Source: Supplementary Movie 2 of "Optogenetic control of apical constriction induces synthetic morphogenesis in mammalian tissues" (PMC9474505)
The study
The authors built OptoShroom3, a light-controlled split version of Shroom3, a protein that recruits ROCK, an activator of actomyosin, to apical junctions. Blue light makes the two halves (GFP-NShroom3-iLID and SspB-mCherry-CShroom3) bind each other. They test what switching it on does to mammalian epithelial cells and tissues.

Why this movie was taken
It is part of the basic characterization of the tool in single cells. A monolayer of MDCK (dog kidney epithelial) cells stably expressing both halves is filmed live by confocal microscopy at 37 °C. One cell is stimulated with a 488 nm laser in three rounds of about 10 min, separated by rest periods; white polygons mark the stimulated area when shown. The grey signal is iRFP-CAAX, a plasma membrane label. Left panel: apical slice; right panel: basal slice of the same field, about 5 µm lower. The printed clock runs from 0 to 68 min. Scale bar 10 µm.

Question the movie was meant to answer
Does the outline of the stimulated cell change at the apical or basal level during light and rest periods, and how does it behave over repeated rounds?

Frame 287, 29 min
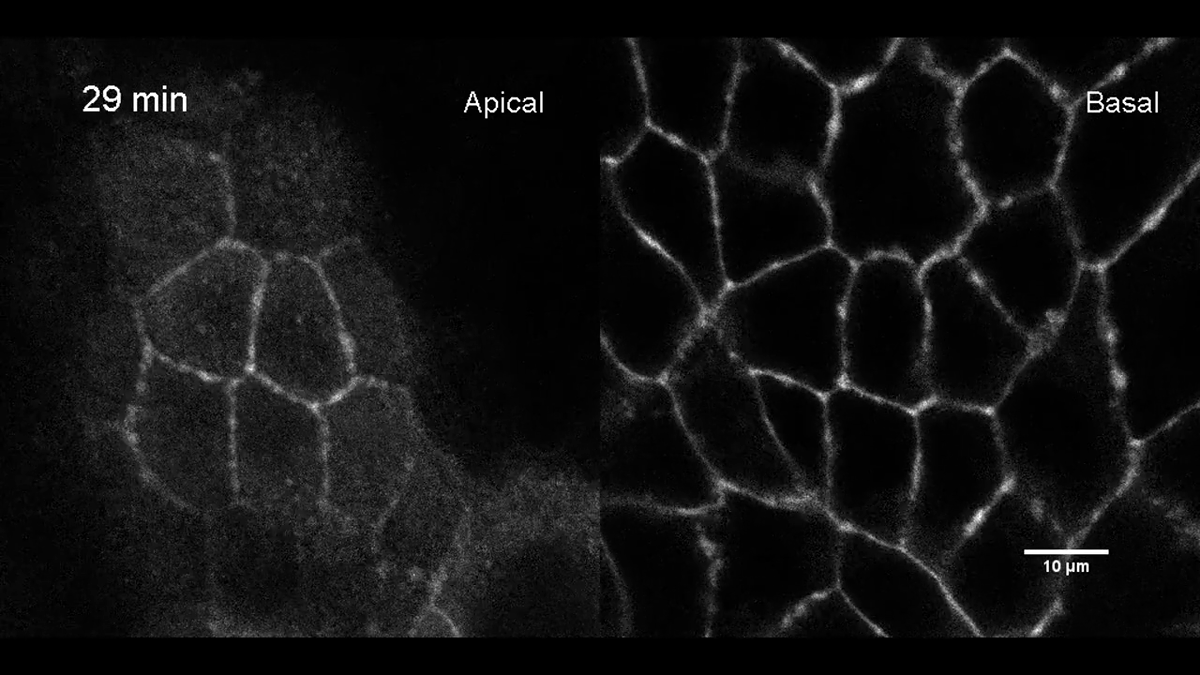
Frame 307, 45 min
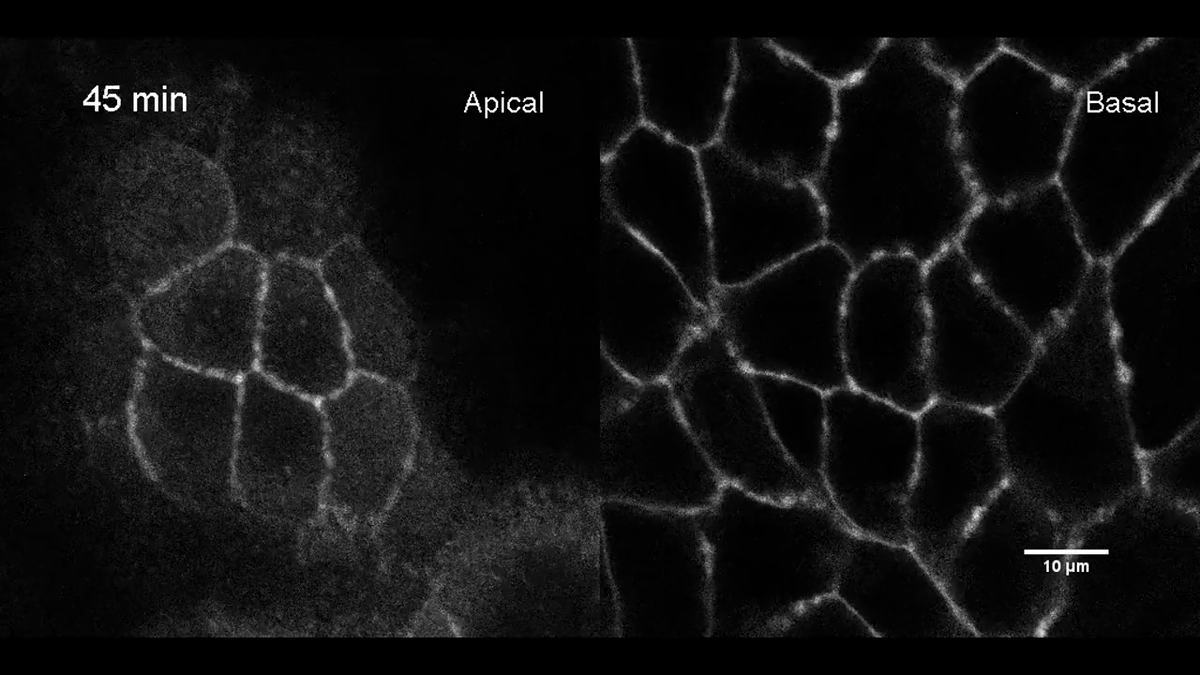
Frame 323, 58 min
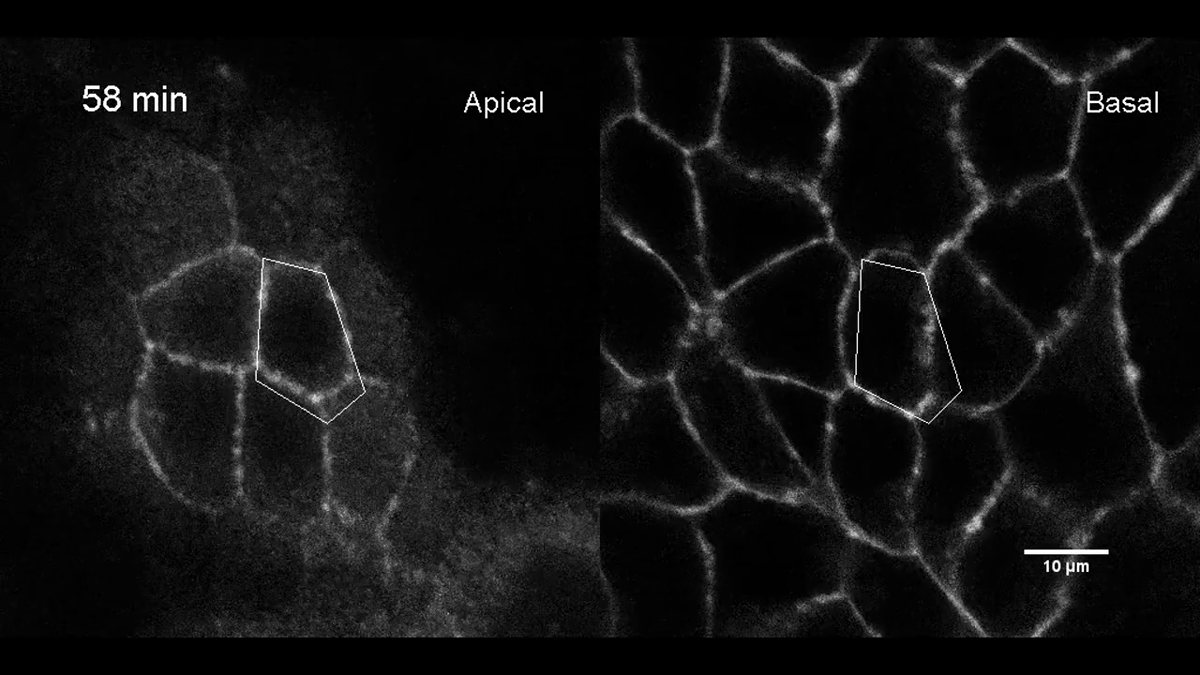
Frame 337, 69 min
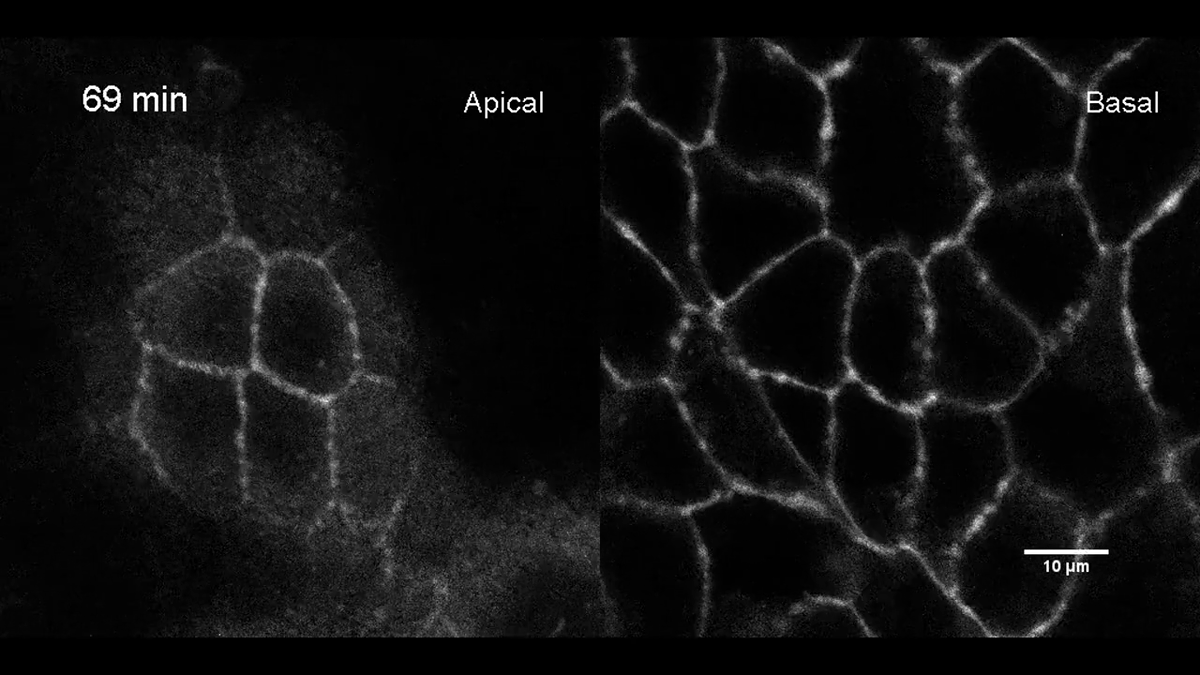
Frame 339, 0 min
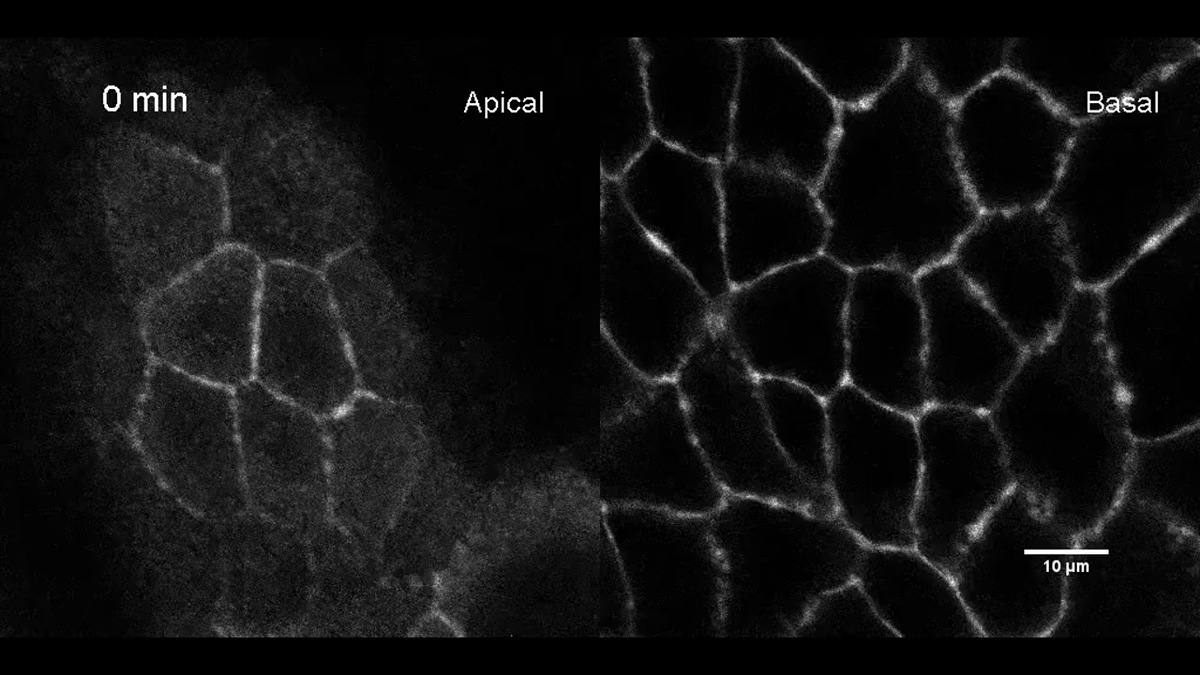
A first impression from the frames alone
The fixed light area comes to cover the neighbours' side of the border, which may weaken the third constriction. The marked polygon stays put while the stimulated apex retracts and the sheet drifts. By the third round the lower corner lies about 2.5 µm inside it, so a strip of the lower neighbours' apices is marked for illumination. Every cell in this line carries both halves, so those neighbours' belts could be activated and pull against the stimulated cell. That would explain a weaker third response without tool fatigue. Incomplete relaxation, photobleaching, less rebuilt Shroom3 or an apex near its limit also fit.

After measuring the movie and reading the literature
Fixed light area overlaps neighbours from round one
As one light-activated cell shrinks, its fixed light area comes to cover strips of neighbouring cells, but this starts in the first light round, and nothing in this movie tests whether it causes the weaker third response.

First, what is missing: whether lit neighbours weaken the third response needs a tracked light area, non-expressing neighbours, or Shroom3 imaging in each round. None of these exists in the files, so the cause is untested.

When one cell in an epithelial sheet is told by light to shrink its top surface, a fixed patch of light soon covers its neighbours. In this one cell the geometry is real. The marked area never moves, and the cell's lower corner goes from ~1.1 µm inside the area's corner to 2.9-3.5 µm in round three. The weaker response is real too: 21%, 19% and 10%, against a resting scatter of 2.2 µm2 in ~165.

The timing does not single out round three. The corner gap is already 3.0 µm at the end of round one and 3.45 at the end of round two. Total overlap is largest in round two (37.5 against 33.4 µm2), which constricts nearly twice as much. Over the three lower neighbours it is 26.2 and 27.8 µm2. In the idea's favour, overlap on the bottom neighbour rises each round (6, 10, 15 µm2), as does the lit length of its junction with the next cell.

Are neighbours recruited at all? Movie 1 shows the recruited half of the tool. With the drawn line masked, 5 of 5 junctions outside the area brighten on the frame it appears, for example 8.0 to 57.6 and 4.4 to 16.1; two of three no-junction controls stay flat and one rises from 1.8 to 6.1. An earlier version of this measurement was contaminated by the line. The lower neighbour's far edge also brightens slowly as overlap grows, though one control window also rose, so growing recruitment remains possible. That target still shrinks from ~141 to ~66 µm2. In the main movie the left neighbour, almost outside the area, shrinks in 3 of 3 rounds (13%, 8%, 9%). I infer that scattered light or shared junctions activate neighbours from the start, as the authors suggest for lit groups (Fig. 2k).

The paper states that the area was the initial apex, and its eight-cell mean shows a third drop about equal to the second, so the mean gives no halving to explain. In this cell, incomplete relaxation, a changed slice depth and less of its own edge inside the area remain open. Lasting remodelling is disfavoured, because re-expansion is largest after round three.

Conclusion: the overlap is an ordinary result of a fixed area; its role in the weak third response is neither shown nor excluded.

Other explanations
1. Overlap weakens the response (the reader's idea), ~0.2. For: rising overlap and lit junction on the bottom neighbour; larger lower overlap at light-on in round 3; similar constriction rates at similar overlap in rounds 2 and 3; in Movie 1 the lower neighbour's far edge, followed as it moves, rises at light-on and creeps up as overlap grows (3.7 before, 6.4, then 9.5; one control window also rose, 1.8->4.4->9.4 then 5.3), so progressive recruitment is not excluded. Against: overlap is itself set by retraction, so rate matching is confounded; total overlap peaks in round 2, which responds well; left neighbour's shrinkage is no larger in round 3 than in round 2; in Movie 1 the target shrinks from ~141 to ~66 µm2 despite larger overlap (1 cell). Pull was not measured.
2. Less of the target's own edge is lit, ~0.1. Outline inside polygon 0.70, 0.73, 0.60; allowing 0.5 µm spill 0.85, 0.94, 0.91.
3. Apex near its limit, ~0.05. Round 2 reached 124.5 µm2, round 3 stopped near 133.
4. Bleaching or less Shroom3, ~0.05: no tool channel here, untestable; Fig. 1h speaks against a general effect.
5. Lasting junction remodelling, ~0.05: re-expansion is largest after round 3 (+30.6 vs 26.3, 23.5 µm2).

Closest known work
PMC9474505 (opened, source): reports neighbours shrinking around a lit group, attributed to scattered light. Left as new: only the overlap per round in this one cell and the 5 of 5 outside junctions recruiting in Movie 1; both extend its own explanation.
PMC13741241 (opened, passages): vertex model based on optogenetic junction experiments; repeated pulses give diminishing responses. Same: weaker later pulses. Differs: cause lies in junction remodelling, not neighbours.
PMC12424725 (opened, passages): closed-loop segmentation and stimulation, a technical answer to a fixed area; not about constriction.
PMC12852791: abstract only.

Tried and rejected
A check junction contrasts: bands crossed the drawn polygon, so part of the jump was the line; replaced by a check with the line masked. My earlier statement that recruitment then declines while overlap grows: dropped, because the junctions move off fixed paths and bleaching is uncontrolled (late values fall in 4 of 5 and end higher than at light-on in 1 of 5), and the tracked far edge rises. Frames 333-336 are the loop restart, not light-off. Rate against strip area: confounded. Full areas of the three lower neighbours: lower borders too faint; bottom cell width dips slightly each round (10.1-11.2 µm). Movie 1 segmentation before light failed and is not used. Basal vertex tracks with low match scores ignored.

